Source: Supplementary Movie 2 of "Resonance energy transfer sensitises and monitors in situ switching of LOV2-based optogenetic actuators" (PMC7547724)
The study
The authors fuse different fluorescent proteins to switches built on LOV2, a blue-light-sensing domain, and ask whether the choice of tag matters for how the switch responds to light. One test tool, optoNES, carries a nuclear localisation signal and a nuclear export signal woven into LOV2's Jα helix; it is designed so that light controls exposure of the export signal.

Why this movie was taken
It is one of six example movies, one per construct. Here cultured rat hippocampal neurons, infected with AAV, express optoNES tagged with the yellow fluorescent protein Ypet and without the extra spacer used in other versions. Grey level shows Ypet, and so where the construct is. Cells receive blue light at one fixed dose. Single widefield view, 40x air objective, about 0.30 µm per pixel if the file was not resized. There are 40 frames; no clock or scale bar is printed, and the frame interval of this file is not stated.

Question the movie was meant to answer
How is the Ypet-tagged construct distributed between nucleus and cytoplasm, and does this change during blue-light exposure?

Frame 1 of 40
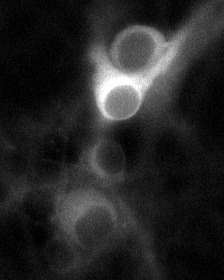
These hippocampal neurons are holding optoNES-Ypet mostly outside the nucleus at the start of the movie. In each of the four clear cell bodies the nucleus is a darker disc inside a brighter shell of cytoplasm. The strongest expresser has packed most of its construct where its processes leave the soma, with only a thin rim on the nucleus's far side. Brightness differs widely between cells, probably reflecting AAV dose, yet the nuclear deficit is shared.

The construct's position is a balance of two transport routes: importins carry NLS cargo in through the nuclear pores, and the exportin CRM1 carries NES cargo out. In the dark, LOV2 should keep its Jα helix docked and the NES hidden, so import should win. Blue light drives a flavin–cysteine bond that releases the helix, exposing the NES and favouring export.

Exclusion in the first frame is therefore informative. Export may be leaking in the dark because Ypet, joined without a spacer, loosens the helix; alternatively, the NLS is weak, or light has already reached the cells, since the frame does not show when exposure began. The nuclei are not empty, although widefield blur from cytoplasm above and below inflates their signal. The test is whether they lose more construct under light.

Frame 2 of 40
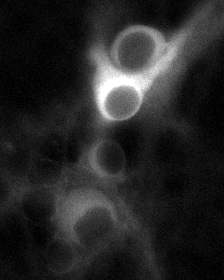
The neurons clear optoNES-Ypet from their nuclei in a single frame step. The nuclear signal drops by about 16% in the strongest expresser and in its neighbour, and by about 14–21% in the two dimmer somata, while unsaturated cytoplasm and processes hold or brighten by a few percent. Bleaching should have dimmed both compartments, so net export fits better. Refocusing is a poor alternative: nuclear edges gain contrast as the nuclei darken, but the blurred light just outside the strongest soma does not fall with its nucleus.

Probably, blue light has released the Jα helix in more of the molecules, letting CRM1 bind the exposed NES and carry them out faster than importins return them. The cytoplasm need only brighten slightly, because the exported protein is diluted into a large pool in the soma and processes.

The first frame was therefore not the fully lit steady state: Ypet without a spacer leaves the construct mostly cytoplasmic at the outset, yet apparently still light-responsive.

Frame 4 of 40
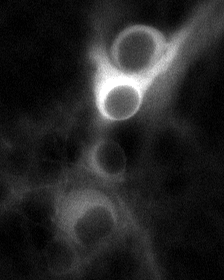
All four clear neurons keep exporting optoNES-Ypet: over the two new frames their nuclei lose roughly another 9–13%, the neighbour and the dimmer somata as well as the strongest expresser. Their nuclear signal now stands about 22–31% below the first frame, and the steps are shrinking. That shared course supports a transport response in each cell rather than a focus change favouring one.

The nuclear interior fades broadly, with no lingering centre or depleted edge. The construct therefore probably diffuses through the nucleoplasm quickly compared with its exit, leaving CRM1 binding and passage through the pores, or release of the helix itself, to set the pace.

The brightest perinuclear cytoplasm is saturated, so its constancy proves little. The unsaturated cytoplasm of the neighbour and the dimmer cells is the better control, and it stays at or slightly above its starting level. The nuclear-to-cytoplasmic ratio is thus falling without sign of bleaching. Despite its cytoplasmic start, the Ypet fusion retains a mobile nuclear pool; because out-of-focus cytoplasm adds a constant background to the nuclei, the true fraction lost is probably larger than it looks.

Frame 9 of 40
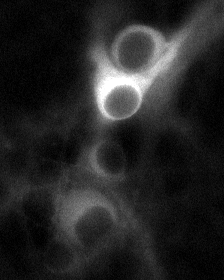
OptoNES-Ypet has reached a new balance between import and export: the nuclei bottomed out soon after frame 4, and over these five frames none of the four changes by more than a few percent. The early loss follows a single fast decay with a half-time of about 0.5–0.7 of a frame interval in every cell, so the cells settled together. The unsaturated cytoplasm eases back by up to about 5% in places, to roughly where it started. The nuclei do not fall with it, so this is not a field-wide bleach; a small focus change or spread into processes could explain it, and the third cell's far rim softens slightly.

A plateau would not mean that transport has stopped. Lit molecules probably still leave through CRM1 while the NLS brings others back, at nearly equal rates. The remaining nuclear signal could be this cycling pool, out-of-focus cytoplasm, or both. With export already favoured at the outset, light had only a limited nuclear pool left to move.

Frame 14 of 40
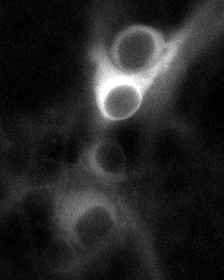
The transport balance is established: over these five frames neither the strongest expresser's nucleus nor its neighbour's changes beyond frame-to-frame noise, and both remain well below their cytoplasm. The dimmer cells hold the same pattern.

The plateau also bears on the early loss. If imaging conditions and frame interval were constant, bleaching should have kept dimming the nuclei at a similar fractional rate; instead, the loss was rapid and then stopped. Unsaturated cytoplasm, meanwhile, is still close to its level in the first frame. Together these favour a rapid net export at the start, with little contribution from bleaching.

No nuclear recovery appears, so there is no sign of a return to import. Probably, enough LOV2 stays lit, with its NES exposed, for CRM1 to match NLS-driven import, although a static image cannot distinguish this cycling from a trapped pool or blur.

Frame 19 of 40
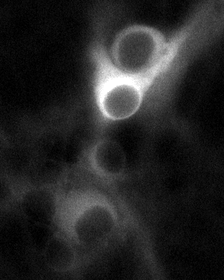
The neurons hold optoNES-Ypet at the same import–export balance: over these five frames no nucleus refills or empties further. The strongest expresser's nucleus stays evenly grey inside its bright cytoplasm, and its neighbour's nucleus also stays well below its shell. The unsaturated cytoplasm is at most a few percent dimmer in places, which fits flicker and slight defocus with perhaps a little Ypet bleaching.

Yellow fluorescent proteins can also enter reversible dark states quickly and then level off, which could mimic an early drop. Such dimming should have affected both compartments, whereas the early loss was confined to the nuclei in bright and dim cells alike, so it does not explain that loss.

The persistent exclusion suggests that export continues to offset NLS-driven import. Without a dark recovery period, the movie cannot show how much of that export depends on light and how much leaks through the spacerless Ypet fusion.

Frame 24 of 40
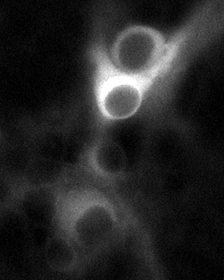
The neurons are still holding optoNES-Ypet at the same import–export balance. No nucleus gains or loses construct beyond about two percent, and each stays darker than its cytoplasm. The dimmer somata keep their cytoplasmic brightness while the fine processes beside them blur a little, which fits slight defocus rather than transport or bleaching.

The steady state also says something about capacity. The strongest expresser carries far more construct than the cells below it, yet its nucleus is still clearly excluded, and its early fractional loss was similar to theirs. Its export machinery, probably CRM1, therefore does not appear to be overwhelmed by this load. Its nucleus is brighter in absolute terms, as expected if a similar fraction remains inside, although blur from the very bright surrounding cytoplasm would do the same. Because that cytoplasm is saturated, its true nuclear-to-cytoplasmic ratio cannot be compared with those of the dimmer cells.

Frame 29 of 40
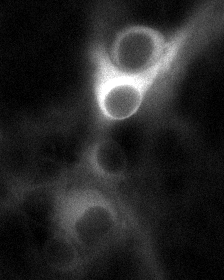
The neurons have not visibly redistributed optoNES-Ypet: both bright cells keep evenly grey nuclei well below their cytoplasm, and the dimmer somata show the same exclusion. Their nuclei are at most a few percent brighter, while edges soften and the haze just outside the strongest soma brightens too, so out-of-focus cytoplasm is a likelier source than renewed import.

This persistence is more informative given the construct's likely size. One Ypet plus LOV2 and its signals should come to roughly 45–50 kDa, and in other cells proteins of about 50 kDa still pass slowly through nuclear pores without a carrier (PMC9437005). If the same holds here, passive leakage would add to NLS-driven import, and the nuclei should gradually refill unless something opposes both. Continuing CRM1 export is the likeliest counterforce, although cytoplasmic anchoring, a larger complex or too short a recording could also hide refilling. Blocking CRM1, for example with leptomycin B, would separate these; this movie alone cannot.

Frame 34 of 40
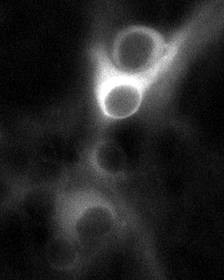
The neurons keep optoNES-Ypet at much the same import–export balance, but the two bright nuclei creep up by about 4–6% over these five frames. The haze just outside those somata has been brightening over the same stretch while edges soften, so most of the creep is probably cytoplasmic light spreading over the nucleus, not refilling; a little slow import cannot be excluded. The dim somata keep their nuclear deficit. A very faint cell beside the lowest soma shows a thin rim around a darker interior, which suggests that exclusion also holds at very low expression, where export machinery is unlikely to be limiting.

A steady distribution need not mean that individual switches stay lit. In other work, the wild-type LOV2 flavin–cysteine bond breaks spontaneously with a time constant of about 55–80 seconds (PMC3867380), so molecules probably keep relaxing and being re-excited under the fixed dose, holding a constant fraction with the NES exposed. Light used to excite Ypet could add to this if it reaches into LOV2's blue absorption band; the filters are not given. Dark leakage through the spacerless fusion would look the same here.

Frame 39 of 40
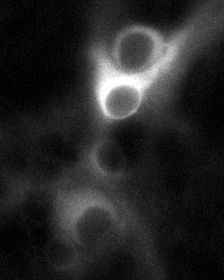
The neurons end this stretch with optoNES-Ypet still mainly outside the nucleus. Both bright cells' nuclei hold within about one percent of their level five frames ago, and the dimmer somata keep their deficit within a few percent, in a slightly softer image. The faint cell's rim blurs again, as expected if focus, not transport, had sharpened it.

Across the movie so far, the construct has been mainly cytoplasmic from the first frame, yet all four clear nuclei lost a further fifth to three tenths of their signal within a few frames and have stayed below their starting level. The speed and confinement of that loss to the nuclei fit light-driven export, although the movie has no unlit control or dark recovery. The simplest guess is that the spacerless Ypet fusion favours export before exposure, leaving a reduced range for light to act on.

The size argument for continuing export assumed monomers. In other work, YPet dimerises weakly (PMC11276004, a preprint); dimers near 95 kDa would leak through pores much more slowly, so persistent exclusion alone is weaker evidence for ongoing CRM1 export.

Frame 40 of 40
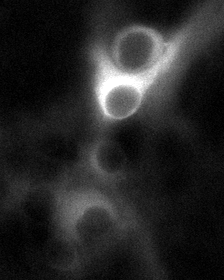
The neurons finish the movie with optoNES-Ypet at the same distribution: in this single step no nucleus gains or loses construct beyond flicker. The strongest expresser's nucleus looks slightly softer and its far rim less crisp, which fits a small focus change rather than renewed import, since its neighbour's nucleus stays about as dark as before.

The Ypet fusion therefore stays mainly cytoplasmic throughout, and light appears to have removed a further part of its nuclear pool in the first few frames, in all four clear cells. Probably the NES is already partly exposed without the spacer, so export outweighs NLS-driven import before light adds more. Weak import, perhaps because the fused Ypet hinders importin's access to the NLS, could give the same starting exclusion. An NES-dead version could separate these: its nuclei should fill if export causes the exclusion, but stay depleted if import is weak.

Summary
OptoNES-Ypet sits where two nuclear transport routes balance: importins bring NLS cargo in, while CRM1 carries NES cargo out. Blue light should release LOV2's Jα helix, expose the NES and shift the balance outward.

In these neurons the balance already favours the cytoplasm at frame 1, where all four clear somata have nuclei darker than the surrounding cytoplasm. Export then strengthens at once: all four nuclei lose about 14–21% of their signal by frame 2 and 21–30% in total, with a half-time of about 0.5–0.7 frame, and the loss is essentially over by frames 4–6. Unsaturated cytoplasm holds or brightens by a few percent, so bleaching or reversible Ypet dimming cannot explain it. From about frame 6 to frame 19 the distribution is flat. From about frame 19 the nuclei creep up by roughly 6–12%, but the image softens and the haze outside the bright somata rises too, so defocus probably accounts for most of it; slight refilling cannot be excluded.

Continuous import and export at equal rates probably maintain this plateau, but the movie does not show transport directly. Times are frame numbers because the interval is not stated.

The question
The Ypet construct is mainly cytoplasmic throughout, in bright and dim cells alike (frames 1, 9, 19, 34 and 40). Its distribution does change during exposure: a fast further loss from every clear nucleus between frames 1 and about 6, then a plateau well below the start.

The paper's supplement describes this loss as blue-light-induced export from a construct with high initial cytoplasmic localisation, and the pixels agree. The movie alone has no unlit control or dark recovery, and the brightest cytoplasm is saturated. In the sibling movies every other construct examined starts more nuclear: spacerless mTq2 and mScarlet range from weakly to clearly nuclear, and the spacer versions of Ypet and mScarlet are strongly nuclear. Where measured, their nuclei lose about two thirds or more of their signal, so Ypet without the spacer has a compressed range. In the mTq2 pair laid out in the supplement, the spacer version carries three NLSs instead of one. If the Ypet pair is built alike, its contrast mixes spacing with import strength; leaky export, weak import, or both remain possible.

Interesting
1. Exclusion and the early fractional loss are similar across very different expression levels. Export is probably not overwhelmed even in the brightest cell. Confidence is moderate, because saturation and blur prevent exact ratio comparisons. Titrate AAV, image without saturation and add leptomycin B.

2. The Ypet nuclei settle faster (half-time under one frame) than the sibling nuclei measured (about 1.5–9 frames). If the movies share one frame interval, strong export, rather than weak import alone, would speed settling this way. Confidence is low: light sensitivity and cells also differ. Measure import and export rates separately, with leptomycin B and dark recovery.

3. The nuclear signal is nearly even, with no obvious nucleolar gaps or spots, although neurons often have prominent nucleoli. Much of it may be blur from cytoplasm above and below, so the true fractional loss could exceed the apparent one; alternatively, the construct enters nucleoli freely. Confidence is low. Confocal sections with a nucleolar marker would separate these.

4. A thin, bright rim persists around the strongest expresser's nucleus on the side away from its processes, though it dims by about a tenth as the nucleus empties, probably because less nuclear light blurs into it. It is most likely a narrow layer of cytoplasm (moderate confidence), but construct held at nuclear pores could add to it (low confidence). Test by super-resolution imaging with pore and membrane markers, comparing NES- and NLS-dead versions.

